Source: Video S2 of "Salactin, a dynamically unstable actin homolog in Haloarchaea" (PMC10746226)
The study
The authors identify Salactin in the salt-loving, rod-shaped archaeon Halobacterium salinarum, film tagged versions of it in living cells, study the purified protein, and test what cells lacking the gene do.

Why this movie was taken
It is part of the description of Salactin in live cells. Wild-type cells keep their native salactin gene and also express Salactin-HaloTag from a plasmid (strain hsJZ86). Two HaloTag dyes were added together: JF505 at the higher dose (25 nM), to label the bulk of the Salactin-HaloTag (magenta), and JF549 at a very low dose (1.25 nM), to mark sparse single molecules (cyan). Cells lie under an agar pad and are imaged by near-TIRF (HiLo) fluorescence. There is one panel, a merge of both colours, with no cell-outline channel. The methods give one image every 5-10 s for this type of experiment; the exact interval here is not stated and no clock is printed. Scale bar 2 µm.

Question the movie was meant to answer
How is the bulk Salactin signal arranged over time, and where are the sparsely labelled molecules relative to it, and do they move?

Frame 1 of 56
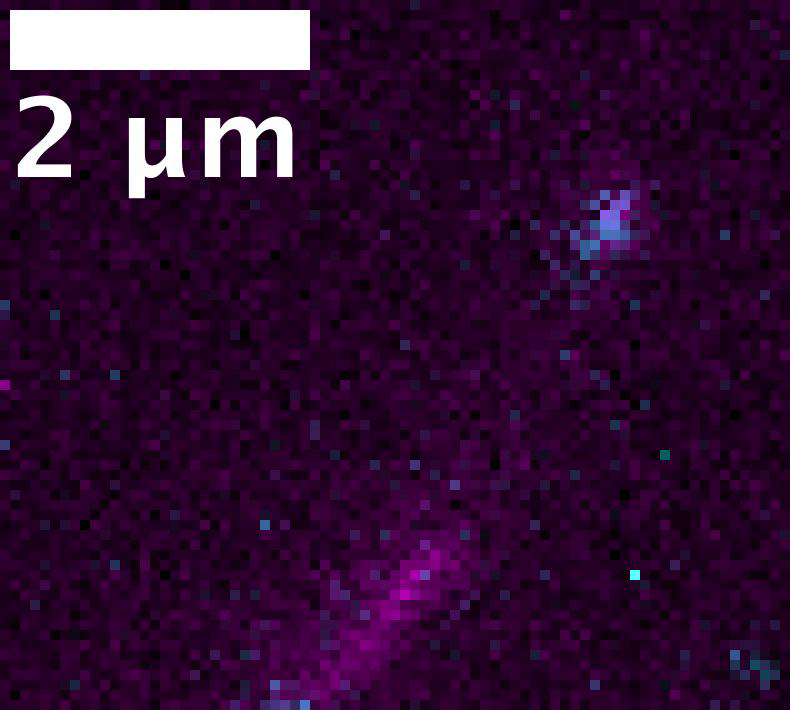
Salactin is an actin homolog in the rod-shaped archaeon *Halobacterium salinarum*. Proteins of this family generally bind ATP and assemble into filaments that can grow, shrink or treadmill. Here Salactin-HaloTag is made alongside the native protein. JF505 reports where most of the tagged pool sits, while scarce JF549 marks individual subunits, which can act as landmarks. If an assembly lengthens by adding subunits at an end, marks already inside it should stay put; if the whole polymer slides, they should travel with it. Free subunits would diffuse too fast to form sharp spots in most exposures.

At the start, the bulk Salactin is already concentrated in an elongated structure, at least 1.4 µm long and continuing out of view. This fits a filament or bundle, though one frame cannot exclude protein spread through a narrow part of a cell. About 2.3 µm beyond its inner end, a compact focus carries both dyes, so labelled molecules there coincide with a local Salactin accumulation. It could lie at a cell end or in a neighbouring cell; without an outline, I cannot tell. In the study's other live-cell movies, Salactin gathers at both ends of single rods and extends inward from them, so one cell with a polar focus is a reasonable first guess. Weaker JF549 clusters sit at the streak's cut-off end and away from it, while isolated specks are probably camera noise. Movement cannot be judged yet.

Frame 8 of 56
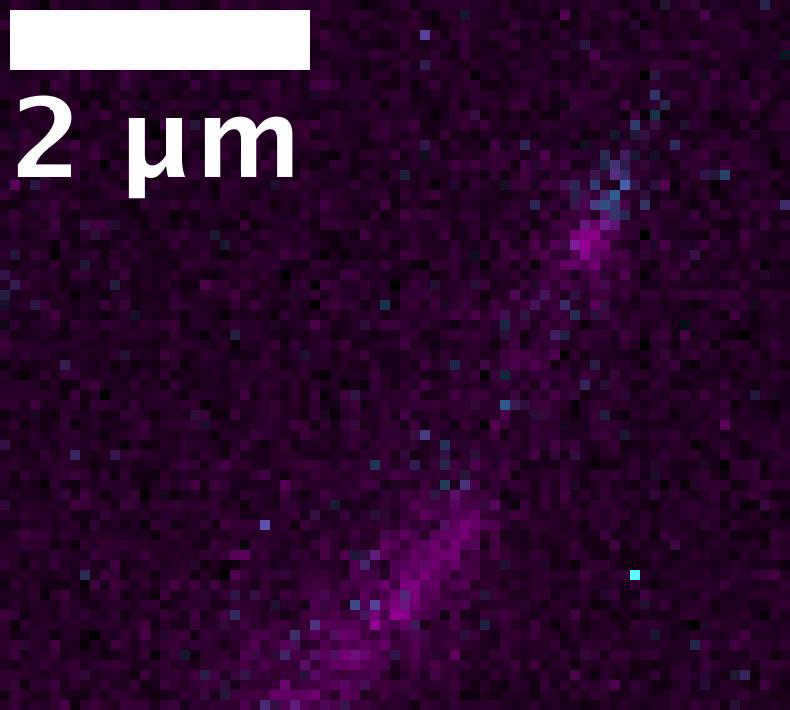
Salactin holds its two accumulations while they change shape. The streak's inner end now reaches roughly 0.2-0.3 µm nearer the distant focus, in an uneven advance close to the flicker. This could be subunits adding at that end, the polymer sliding, or more of it entering the illuminated layer.

The distant focus has stretched, with its bulk peak shifted slightly toward the streak. Faint bulk signal and scattered JF549 now run along the line between the two. That makes it more likely that both lie in one long rod, with the focus near its far end, probably a pole, and mobile subunits between.

JF549 at the focus faded by frame 3, returned by frames 5-7, and now lies mostly on the outer side of the bulk peak. Molecules could be exchanging there, though blinking, bleaching or focus shifts would look similar. Another JF549 burst at the streak's cut-off end also vanished, so no mark inside the streak lasts long enough to separate end growth from sliding.

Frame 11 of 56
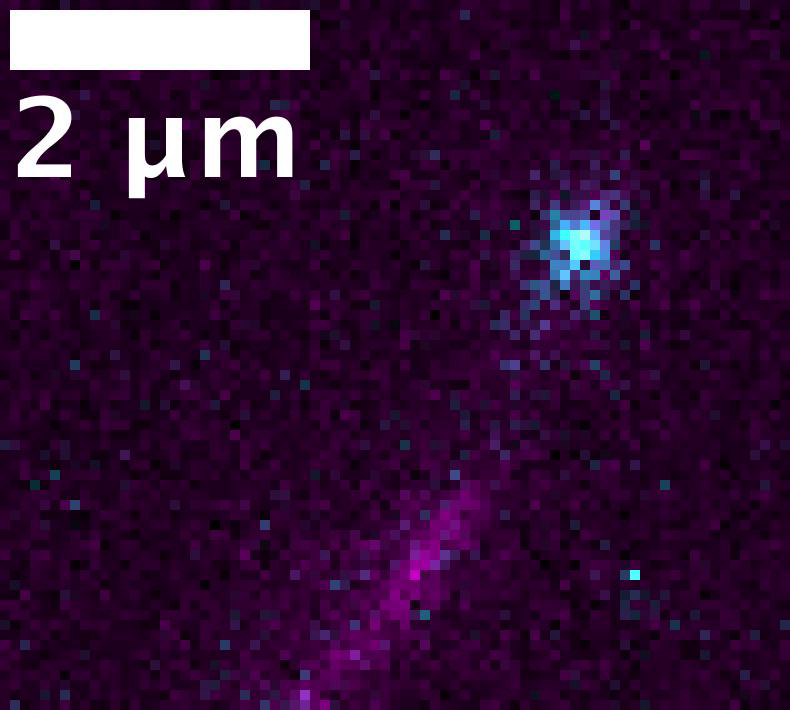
Labelled Salactin is now held at the distant focus rather than only passing through. A strong JF549 spot appears there by frame 9, dims slightly in frame 10 and is brightest now. After a small inward shift of at most 0.1 µm, its centre stays in place, almost exactly where the bulk peak sat in frame 8. A freely diffusing subunit would not hold position across three exposures, so these molecules are probably bound in an assembly or trapped at the presumed pole. The rise could mean several subunits arriving, but one dye leaving a dark state or moving into focus would look similar. Weaker JF549 trails toward the streak, possibly mobile molecules or a short extension of the focus.

The bulk streak persists, and its inner tip shifts no more than it flickers; a faint patch ahead of it in frame 10 is gone now. The steady JF549 mark lies outside the streak, so it cannot yet distinguish end growth from sliding there.

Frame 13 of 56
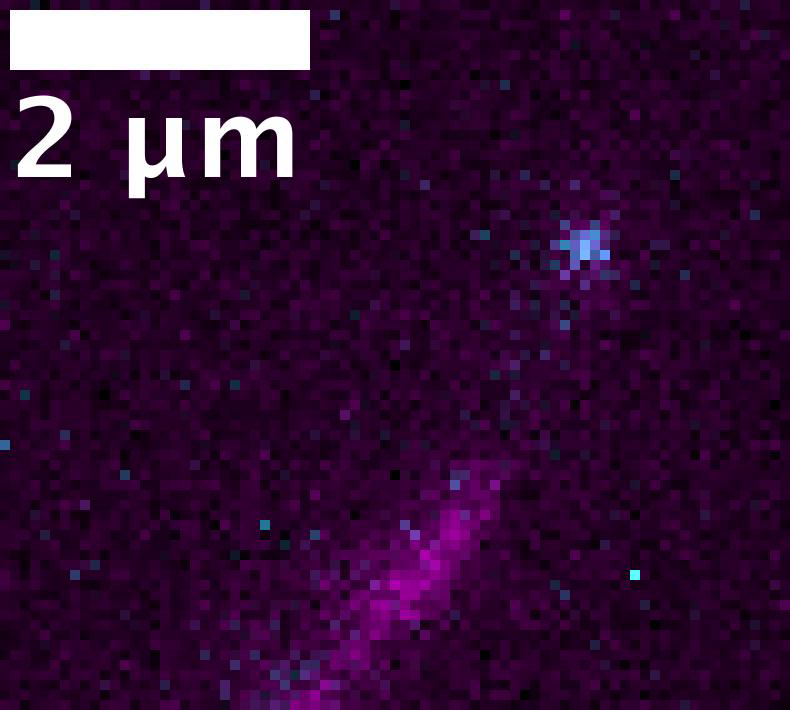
Salactin at the distant focus stays in place while most of its JF549 signal is lost. The spot is still strong in frame 12, then drops sharply in one frame to a small remnant, its centre staying within about 0.1 µm. Loss without travel fits one or more dyes bleaching or going dark on held molecules. Subunits leaving the assembly would look the same, so this is not evidence of disassembly. The remnant still coincides with bulk signal, so some Salactin remains there, supporting the earlier reading of a bound or trapped pool.

The bulk streak has brightened along much of its visible length, and its inner tip sits perhaps 0.1-0.2 µm nearer the focus. A polymer adding subunits at that end could do this, but brightening well behind the tip suggests that more of the bundle has also come into the illuminated layer, or that subunits have joined along its sides. No lasting JF549 mark appears inside it, so growth and sliding remain unresolved.

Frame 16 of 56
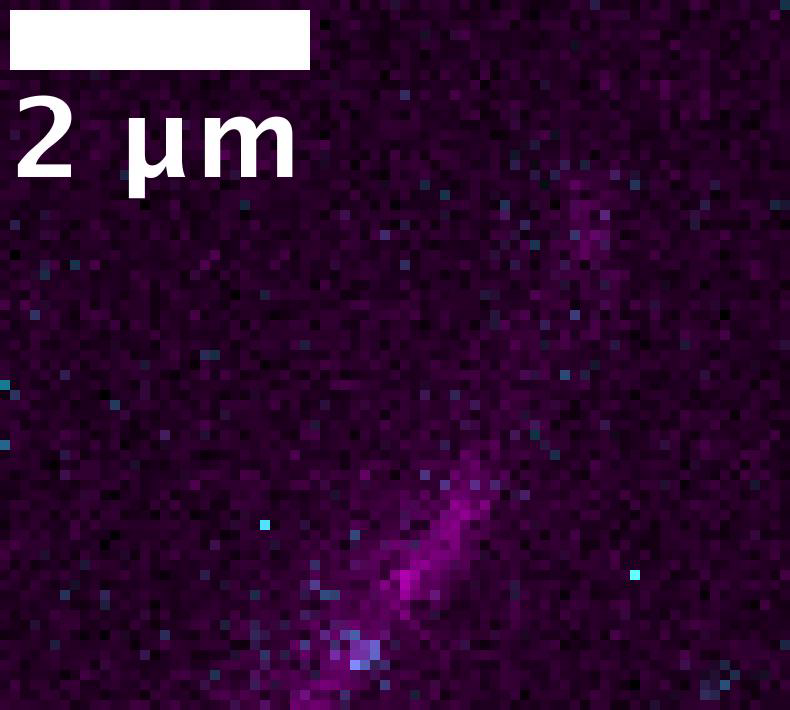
The Salactin held at the distant focus loses its JF549 signal. It weakens through frame 14, is looser in frame 15 and is gone now, without any visible track toward the streak. The bulk signal there persists only as a faint patch, so some Salactin remains. Bleaching explains the JF549 loss most simply, though dyes entering a dark state would look the same. The weaker bulk signal leaves room for subunits leaving, or for the focus moving out of the illuminated layer.

A new JF549 spot has appeared along the bulk streak, roughly 1.4 µm behind its inner tip, in this frame only. It probably is real labelled Salactin. It appears far behind the tip in a stretch of bundle that was already there, so end addition to a single filament does not explain its arrival; a dye leaving a dark state, a subunit joining the bundle's side, or a filament ending inside the bundle would. It is too far from the old focus to be linked to that loss. If it lasts, it is the landmark missing so far: fixed while the tip moves would mean end growth, moving with the tip would mean sliding.

The streak's tip lies about 0.1 µm farther on than in frame 13. That is close to the scatter between frames, but it continues a steady creep of about 0.4-0.5 µm since the first frame, so the polymer seems to be lengthening slowly.

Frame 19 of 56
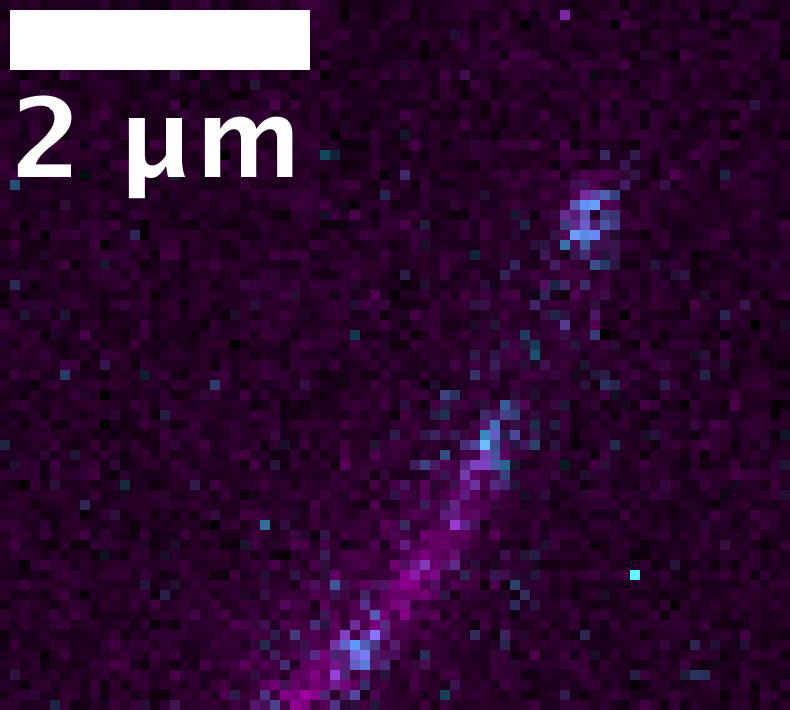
Salactin now gives its first useful landmark inside the streak, and it favours growth at the inner end over sliding. The JF549 mark behind the tip lasts through all four frames and stays within about 0.1 µm, so its labelled molecules are probably bound in the polymer. Meanwhile the bulk tip has crept roughly 0.2 µm toward the focus, widening the gap between mark and tip and extending the slow advance seen since the start. JF549 appears right at the tip in this frame, as expected if labelled subunits are joining there, though one frame cannot show that they stay. The advance is small, and a tip tilting into the illuminated layer remains possible.

At the distant focus, JF549 returned abruptly in frame 17 at nearly the same place and persists. Permanent bleaching alone cannot explain a loss followed by a return, so fresh subunits have arrived there or dyes have recovered or come back into focus. Sparse JF549 between focus and tip may be mobile subunits, but no track links them.

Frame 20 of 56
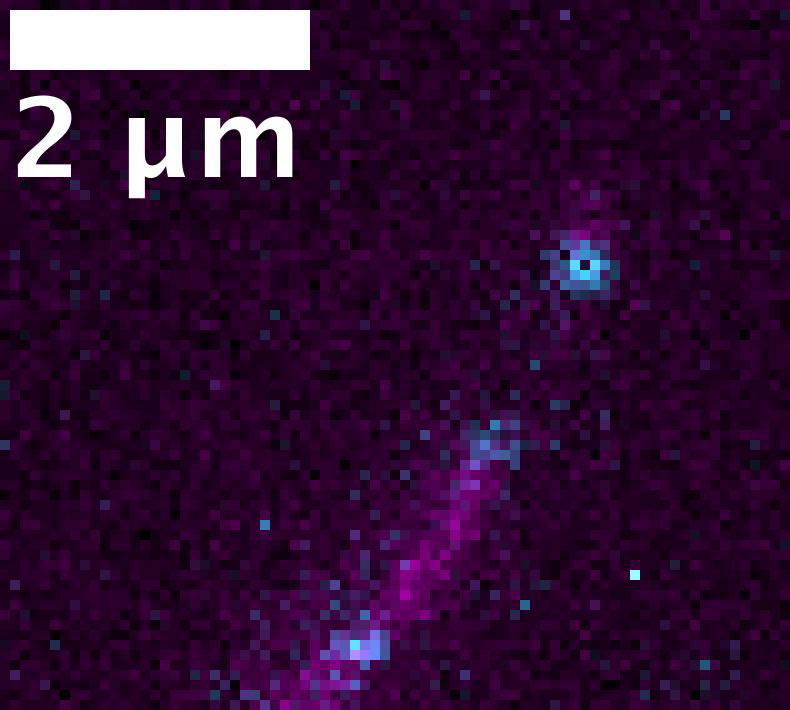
Labelled Salactin near the presumed pole is less fixed than it seemed. The JF549 spot now lies about 0.3 µm closer to the streak, brighter and more compact, while a faint bulk patch stays near the old position. The labelled molecules may have moved off that patch, or the old dyes may have gone dark as another labelled subunit or small oligomer appeared beside it. One step cannot separate these, but movement of the whole cell is unlikely because the streak did not shift with it. The spot's dark centre is a camera defect, not a Salactin ring.

In the streak, the inner JF549 mark again holds its place within about 0.1 µm, strengthening the case for molecules bound in a polymer that is not sliding. JF549 also persists at the tip, dimmer and more spread out, so some labelled subunits may have been retained there. The tip itself makes no clear advance, so this interval adds no new evidence of growth.

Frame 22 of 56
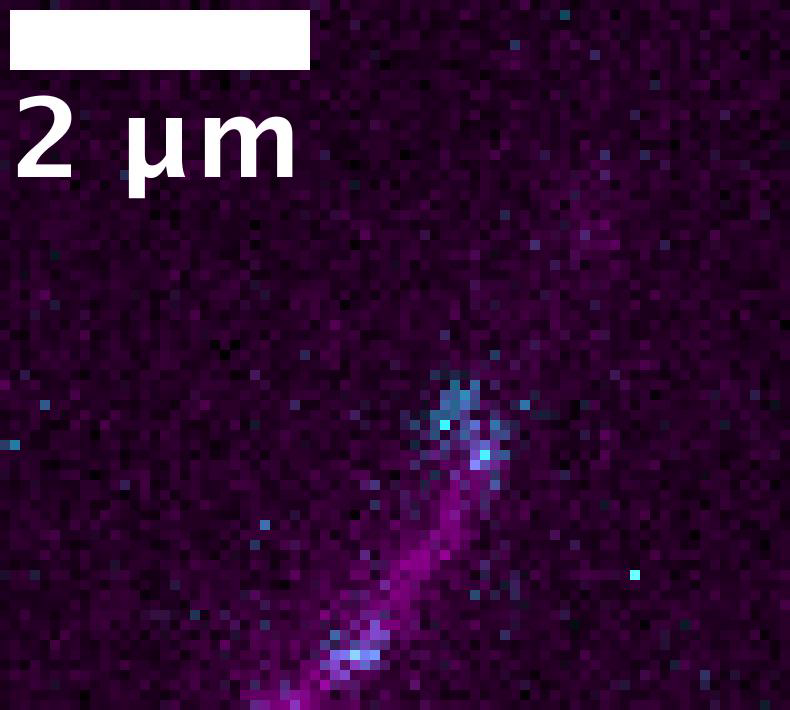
Salactin now appears to hold labelled molecules at the streak's inner tip. The JF549 mark first seen there in frame 19 has lasted through four frames, and over this interval it stays within about 0.1 µm. The mark farther back is equally steady, so the gap between the two barely changes. That is what subunits bound in one polymer would do, and it strengthens the earlier hint that labelled subunits had been added at the tip. The bulk tip makes no clear advance, so growth seems slow or paused.

Near the presumed pole, the JF549 spot persists through frame 21 and is then gone, while the bulk patch has dimmed. In the same frame a diffuse JF549 cloud appears about 0.2-0.3 µm from the tip mark, roughly 1.2 µm from the lost spot. A small Salactin oligomer may have left the pole and approached the tip, but no path is visible; a dye going dark as a different mobile molecule arrived would look the same.

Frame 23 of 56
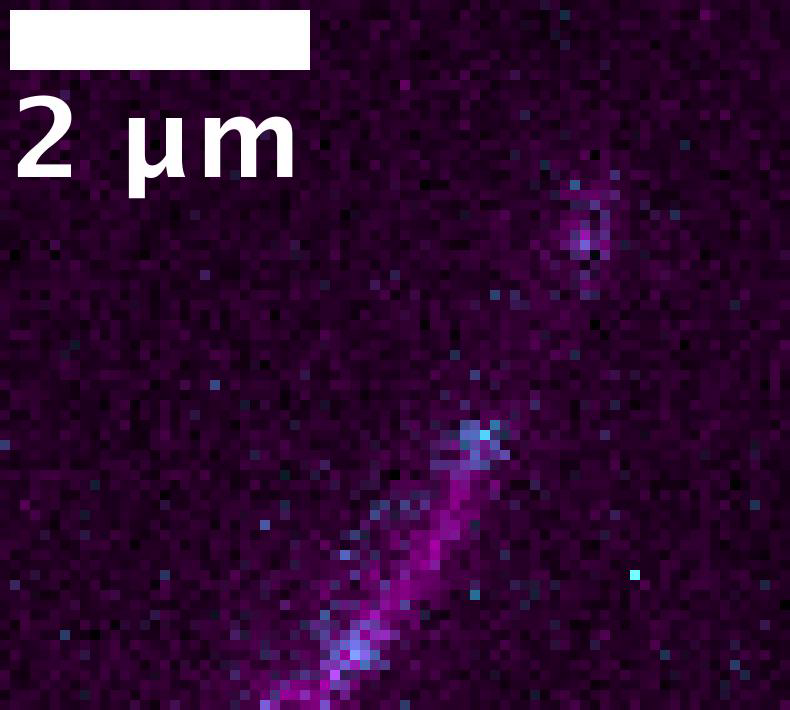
Salactin in the streak keeps both of its marked sites, while the diffuse JF549 cloud beside the tip is gone after a single frame. Molecules that brief were probably mobile, or their dye went dark. The tip mark is broader but not brighter, so nothing shows that the cloud's subunits joined the polymer. Neither mark has moved detectably along the streak, and the distance between them is unchanged, as expected of subunits bound in one polymer that is not sliding. The bulk tip makes no clear advance, so growth still looks slow or paused.

Near the presumed pole, the bulk patch is brighter again, with weak JF549 on it. The dimming in frame 22 was therefore at least partly reversible, probably from movement in and out of the illuminated layer or exchange of subunits. That weakens my suggestion that an oligomer left the pole for the tip.

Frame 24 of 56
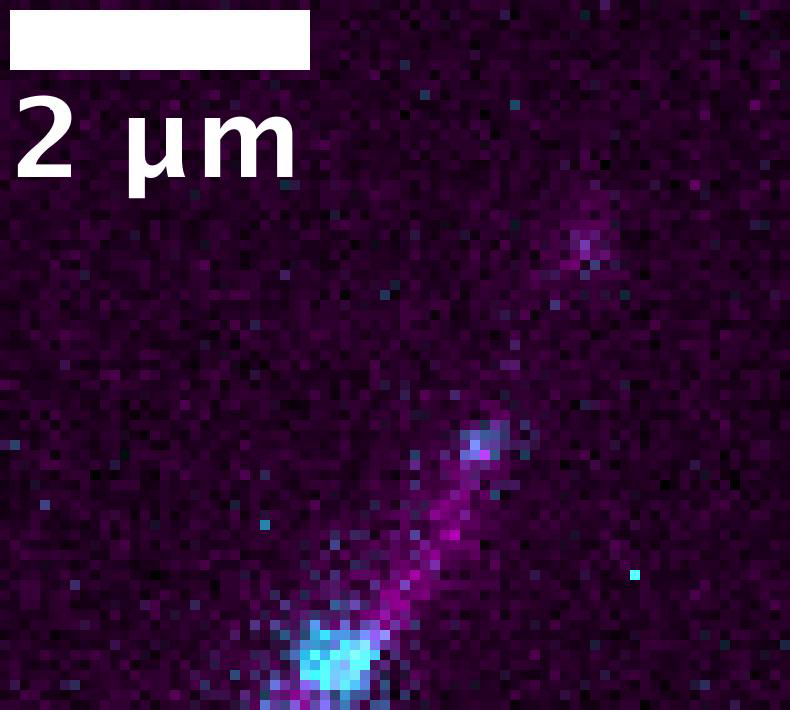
Labelled Salactin suddenly becomes much more prominent at the mark farther back in the streak, while the polymer around it hardly changes. The JF549 signal there jumps from a modest spot to one that saturates the display within a single frame, and its centre lies about 0.1 µm farther from the tip and slightly to one side. The bulk signal just ahead of it has, if anything, dimmed, so the whole bundle moving into the illuminated layer is unlikely. More likely, another labelled subunit or a small oligomer has arrived beside the older mark, or dark dyes there have switched on. Side binding to the bundle is possible, but one frame cannot show whether the molecules are bound. The older mark is now hidden, so this offset is not evidence of sliding.

The tip mark stays within about a pixel, and the bulk tip does not clearly advance, which supports retained subunits and slow or paused growth. The presumed polar patch persists with less JF549.

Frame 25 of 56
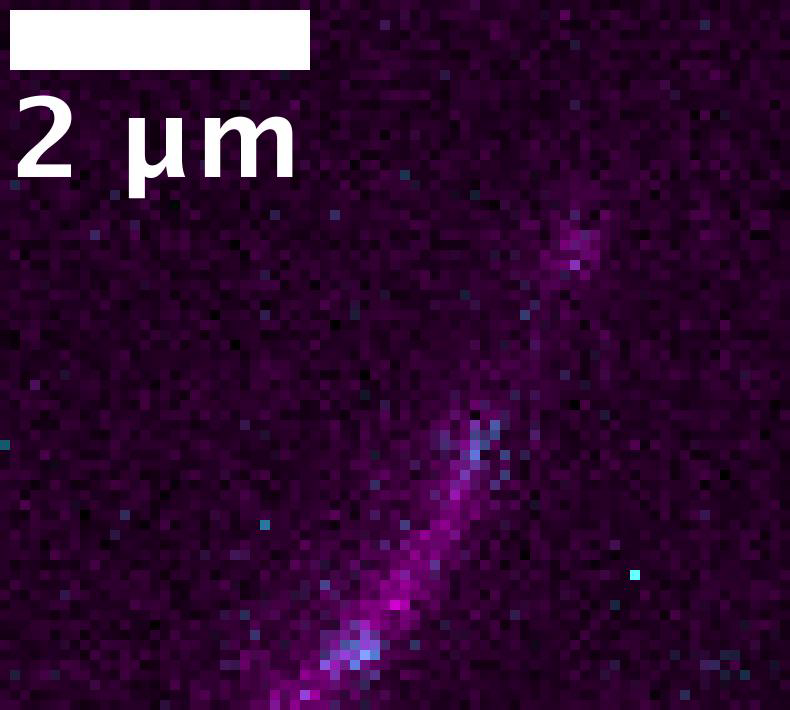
The extra labelled Salactin at the rear mark did not stay: the burst is gone after one frame, leaving a modest JF549 spot about 0.1 µm nearer the tip, back on the streak where the older mark lay. That supports a subunit or small oligomer that visited briefly, or a dye that flashed and went dark, and weakens my suggestion of side binding. The bulk streak has brightened just as JF549 fell, so the bundle leaving the illuminated layer does not explain the loss. The re-emerging mark suggests that the older molecules stayed bound in a polymer that is not sliding.

At the tip, JF549 is dimmer and more scattered but still centred within about a pixel of its earlier position. Some labelled subunits are probably retained there, though bleaching or loss could have removed others. The bulk tip does not advance, so the brighter streak behind it is not evidence of end growth. The presumed polar patch persists, almost without JF549.

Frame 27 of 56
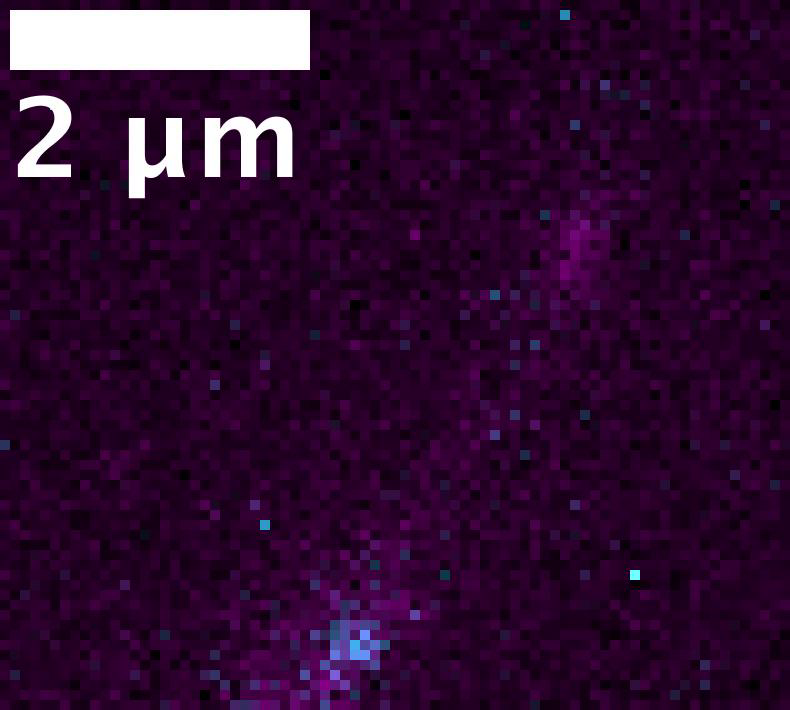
The Salactin polymer appears to collapse from its inner end. It is intact in frame 26, with JF549 still compact at the tip, but by the current frame about 1-1.3 µm of the bulk streak has vanished together with the tip mark. The rear mark stays in place, so the polymer did not slide backward. The surviving part lost bulk too, roughly a quarter to two-fifths of its signal, while the rear mark did not dim. That suggests a bundle in which one or more filaments disassembled over much of their length and a shorter one, carrying the mark, remained.

Slow growth followed by sudden loss resembles dynamic instability, known from the bacterial actin homolog ParM, where filaments without an ATP-bound cap disassemble rapidly [PMC3794156]. ATP state is not visible here, and severing would look similar. The undimmed rear mark and the persisting presumed polar patch argue against whole-field focus loss. The front tilting out of the illuminated layer remains possible. Inward-growing Salactin streaks in the study's other movies also vanish within about a frame, which makes a tilt in this one cell less likely.

At the presumed pole, a JF549 spot appears only in frame 26, before the collapse is seen, so it is not evidence of released subunits arriving.

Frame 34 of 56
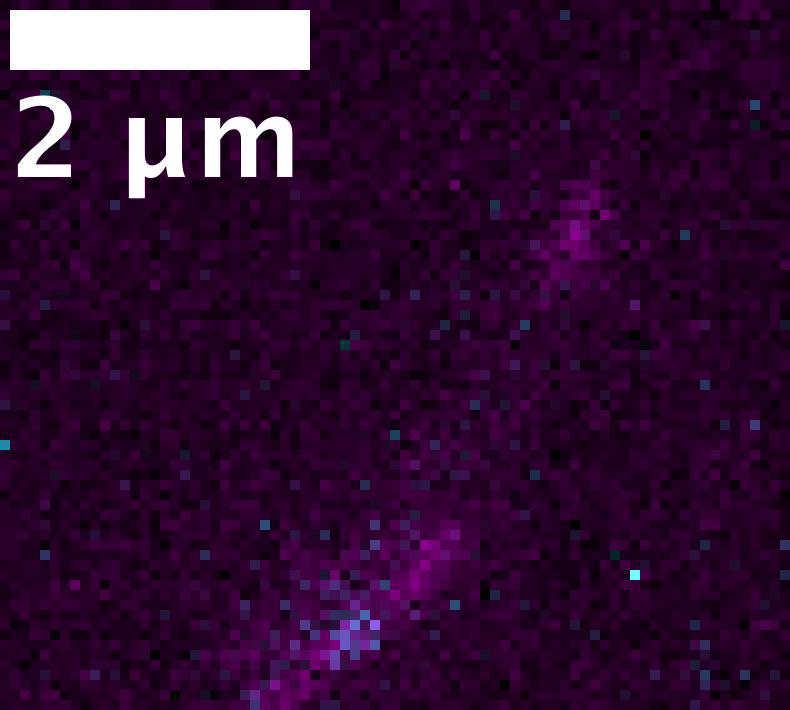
Salactin appears to be regrowing from the remnant left by the collapse. From frame 28 the bulk signal extends past the rear JF549 mark again, and by about frame 32 its tip lies roughly 1 µm ahead of the mark, a gain of some 0.5-0.7 µm. It then holds there, varying only within flicker. The mark stays within about a pixel, so the polymer is not sliding forward; subunits are most likely adding at the same inner end that was lost. Loss within about one frame but recovery over several strengthens the dynamic-instability reading, with the surviving part acting as a base for rescue. A front tilting gradually back into the illuminated layer is still possible.

The new segment carries no stable JF549 mark, unsurprising with such sparse labelling. The rear mark weakens in frame 34 without moving, through bleaching, blinking or subunit loss. At the presumed pole, bulk Salactin persists and JF549 appears only briefly around frames 32-33, so the collapse and regrowth left that pool largely intact.

